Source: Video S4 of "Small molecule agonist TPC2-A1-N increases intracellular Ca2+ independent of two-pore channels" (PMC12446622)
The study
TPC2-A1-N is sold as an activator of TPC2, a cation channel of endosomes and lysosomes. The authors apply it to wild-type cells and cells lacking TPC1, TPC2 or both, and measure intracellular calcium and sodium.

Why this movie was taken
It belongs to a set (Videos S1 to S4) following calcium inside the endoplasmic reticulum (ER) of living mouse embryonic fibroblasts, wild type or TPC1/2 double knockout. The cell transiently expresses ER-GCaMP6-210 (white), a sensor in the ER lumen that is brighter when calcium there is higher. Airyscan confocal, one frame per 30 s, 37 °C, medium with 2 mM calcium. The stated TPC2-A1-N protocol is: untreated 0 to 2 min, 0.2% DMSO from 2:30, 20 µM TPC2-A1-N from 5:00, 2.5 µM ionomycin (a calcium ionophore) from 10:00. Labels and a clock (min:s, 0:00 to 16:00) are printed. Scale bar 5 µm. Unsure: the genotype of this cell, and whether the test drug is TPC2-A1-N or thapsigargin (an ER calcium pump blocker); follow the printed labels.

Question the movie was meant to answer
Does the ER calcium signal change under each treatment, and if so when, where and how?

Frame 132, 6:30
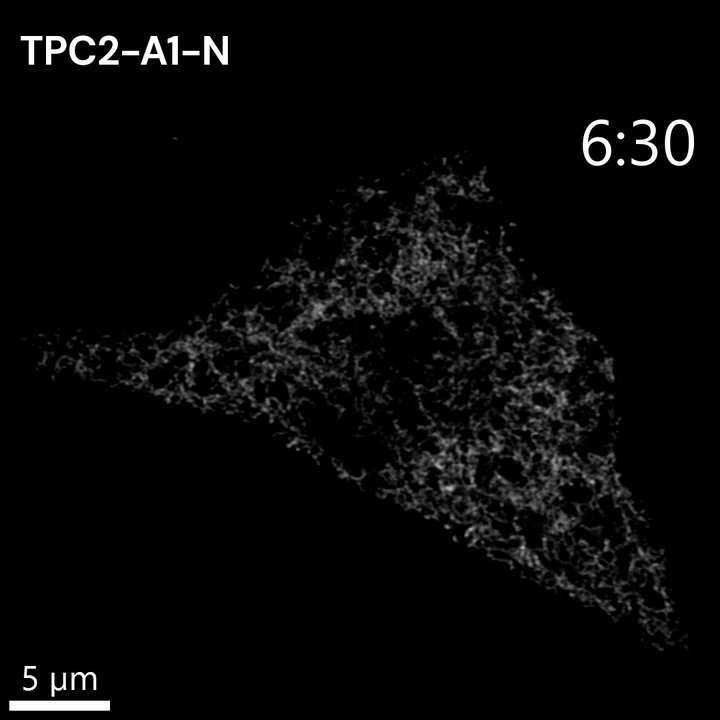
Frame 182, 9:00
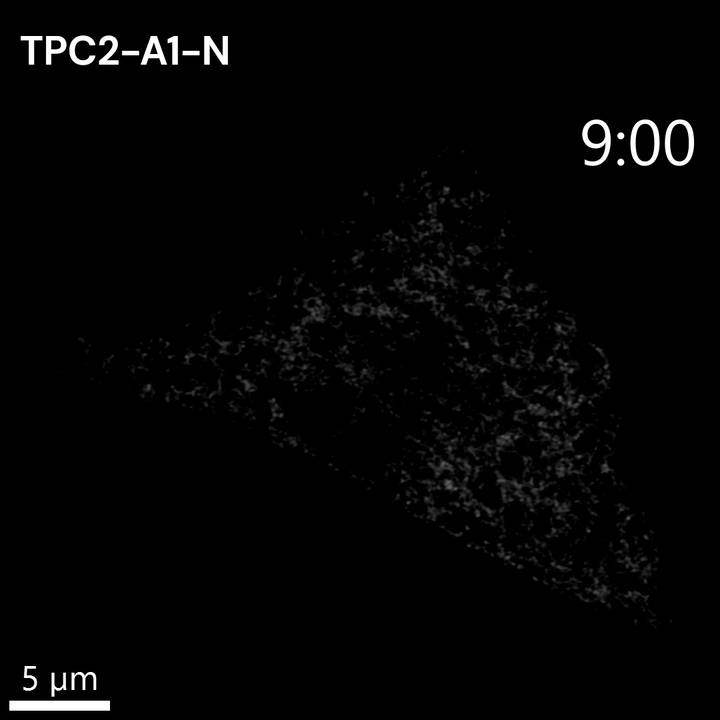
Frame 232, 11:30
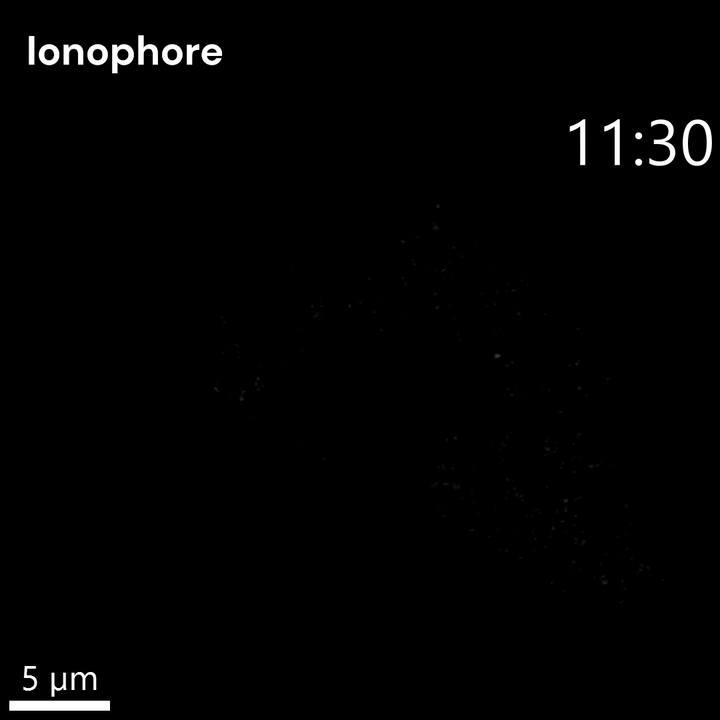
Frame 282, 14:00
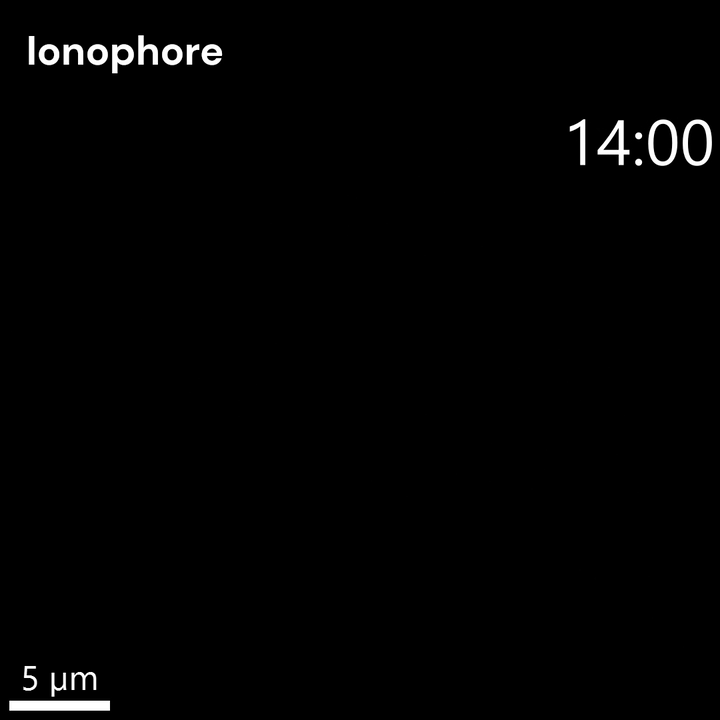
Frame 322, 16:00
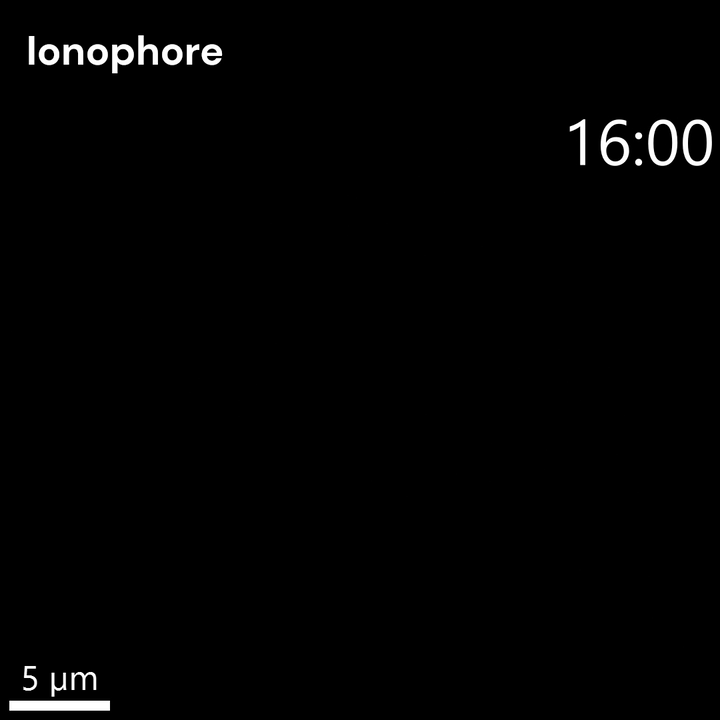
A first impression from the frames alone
Delayed, synchronous and short-lived ER reloading long after the ionophore label. From the summary (these frames are not in the contact sheets): the ER lights up cell-wide at 16:30, peaks near 60% of its pre-drug level at 17:00 and fades to dots by 18:00. Seen: complete darkness from 14:00 to 16:00. Known: ionomycin acts within tens of seconds to about 1.5 min elsewhere, including the companion cells. Inference: a lag of over six minutes followed by an abrupt cell-wide rise resembles a threshold event, such as an unlabelled second addition, sudden plasma-membrane failure or late mixing, more than gradual ionophore loading. The background clock ends at 16:00, so the extra stretch may include an undocumented step.

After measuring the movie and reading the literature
Calcium refill arrives six minutes after its label
In one of four mouse cells the calcium store refilled all at once 6.5 minutes after the printed ionophore label, probably because the ionophore was added or arrived late; the brief refill itself is seen in all four cells.

What could not be tested comes first: no log or marker shows when ionomycin reached the cell, and Fig. S10, which shows this cell, could not be opened. The cause below is inferred.

The event is real, in one cell. This TPC1/2-knockout fibroblast loses its ER calcium signal after TPC2-A1-N and is below the display floor from 14:00 to 16:00. At 16:30 (frame 332) the ER lights up everywhere: 26 of 26 tiles are above half their later maximum. The signal peaks at 17:00 and is nearly gone at 18:00. The first reader's 60% depends on the metric, 35% to 73% of the 4:30 level, with bleaching uncorrected. The clock simply runs on to 18:00.

The refill itself is ordinary. In 4 of 4 ER movies an emptied ER brightens within one or two frames in 2 mM calcium and then falls. In S4 the pieces shrink from 617 to 117 px over one minute. The paper plots the rise (Fig. 5A, B), and ionomycin-induced ER fission is known in neurons (PMC2668765). Only the lag is unusual: 6.5 min in 1 of 4 cells, against 0.5, 1.5 and 1.5 min.

Did ionomycin arrive at 10:00? Raw brightness falls faster afterwards, but the movie is clipped at a black level. Allowing for this, S4's decay ratio stays between 0.74 and 0.91 per 30 s from 8:30 to 13:30 with no break at the label, although its lowest value is at 10:00. In S2, the one companion with signal left, brightness collapses one frame after the label, from 25,886 to 21 where about 10,000 was expected, and refill follows a minute later. That is a single positive case, possibly defocus, and S1's decay does not follow the model.

Methods say the drug stayed on until fluorescence was 'almost undetectable'. At 10:00 the other three cells were at or below 1.3% of start; this one was at 4.2%. I infer that the addition was delayed and the 10:00 label copied from the template (about 65%). Against this, Methods and legend state 10:00, and the rise came over two minutes after darkness. Slow mixing (17%) looks identical. A biological threshold (8%), second addition (5%) or membrane failure (2%) remains possible. Genotype is not enough, as S2 shares it.

The use is a caution: in Video S4 alone, the 'Ionophore' label should not be trusted for timing.

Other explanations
Slow delivery or poor mixing in the dish (about 17%, inference). It fits the unbroken decay and one cell of four. Against: 3 of 3 companions respond within 1.5 min. The movies cannot separate it from late addition.
A real cell-specific threshold with ionomycin present from 10:00 (about 8%). Fits the abruptness. Against: no break in decay at 10:00; S2, also TPC1/2-KO, lagged only 1.5 min. Untested: cytosolic calcium was not imaged.
A second, unrecorded addition (about 5%). Fits the timing. Against: the first addition would have had no visible effect.
Sudden plasma-membrane failure (about 2%). Fits a flood of calcium. Against: the same refill occurs in 3 of 3 companions soon after the label. Untested: no membrane-integrity dye.
Display, focus or splice artefact (about 1%). Against: the outline at 16:30 registers to 10:30 within about 3 px, though with high error (0.54); the clock is continuous; the cell shape is retained.
Genotype as cause of the lag: both S2 and S4 are TPC1/2-KO with lags of 1.5 and 6.5 min, so genotype alone does not explain it (2 cells).

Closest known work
Nearest: PMC12446622 (source, opened). Same cells, sensor and ionomycin refill. Differs: its plotted refill is prompt and sustained. What is left as new is only the 6.5 min lag in one cell, which is probably a timing error.
PMC2668765 (opened, passages): 5 uM ionomycin fragments neuronal ER. Same: ionophore-induced ER fission. Differs: neurons, NMDA-receptor-dependent, no luminal refill.
PMC13462750 (opened, passages): 20 uM TPC2-A1-N empties the ER within 4 min and fails to induce store-operated entry in HEK-293 cells. Same: ER emptying by the drug. Differs: no ionomycin refill of the ER in the passages read.
PMC6153602 (opened, passages): 2.5 uM ionomycin depletes stores; store-operated entry is needed for acute refilling. Differs: no delayed refill after ionomycin in the passages read.
Ten searches returned no title or opening describing a minutes-long ionomycin lag in ER refilling; this covers only openly licensed papers.

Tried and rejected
Amplifying dark frames eightfold: nothing at 14:00-16:00, pixels are clipped to black.
Stage jumps as a mark of additions: only one clear jump in S4 (15 px in x at 5:00), none at 2:30, so absence at 10:00 means little.
Plain log-slope: steepens after 10:00 (-0.40 to -0.88 per 30 s), which goes against my reading if taken at face value; with a black cut-off of 8 or more grey levels it disappears.
S2 ratio of 0.00 at 10:30: withdrawn, baseline was that same frame; redone raw in a check.
Genotype as cause of the lag: rejected (S2 has the same genotype and a short lag).
Edge-last fading as a general rule: clear in S4, weak in S1 and S2, inconsistent in S3.

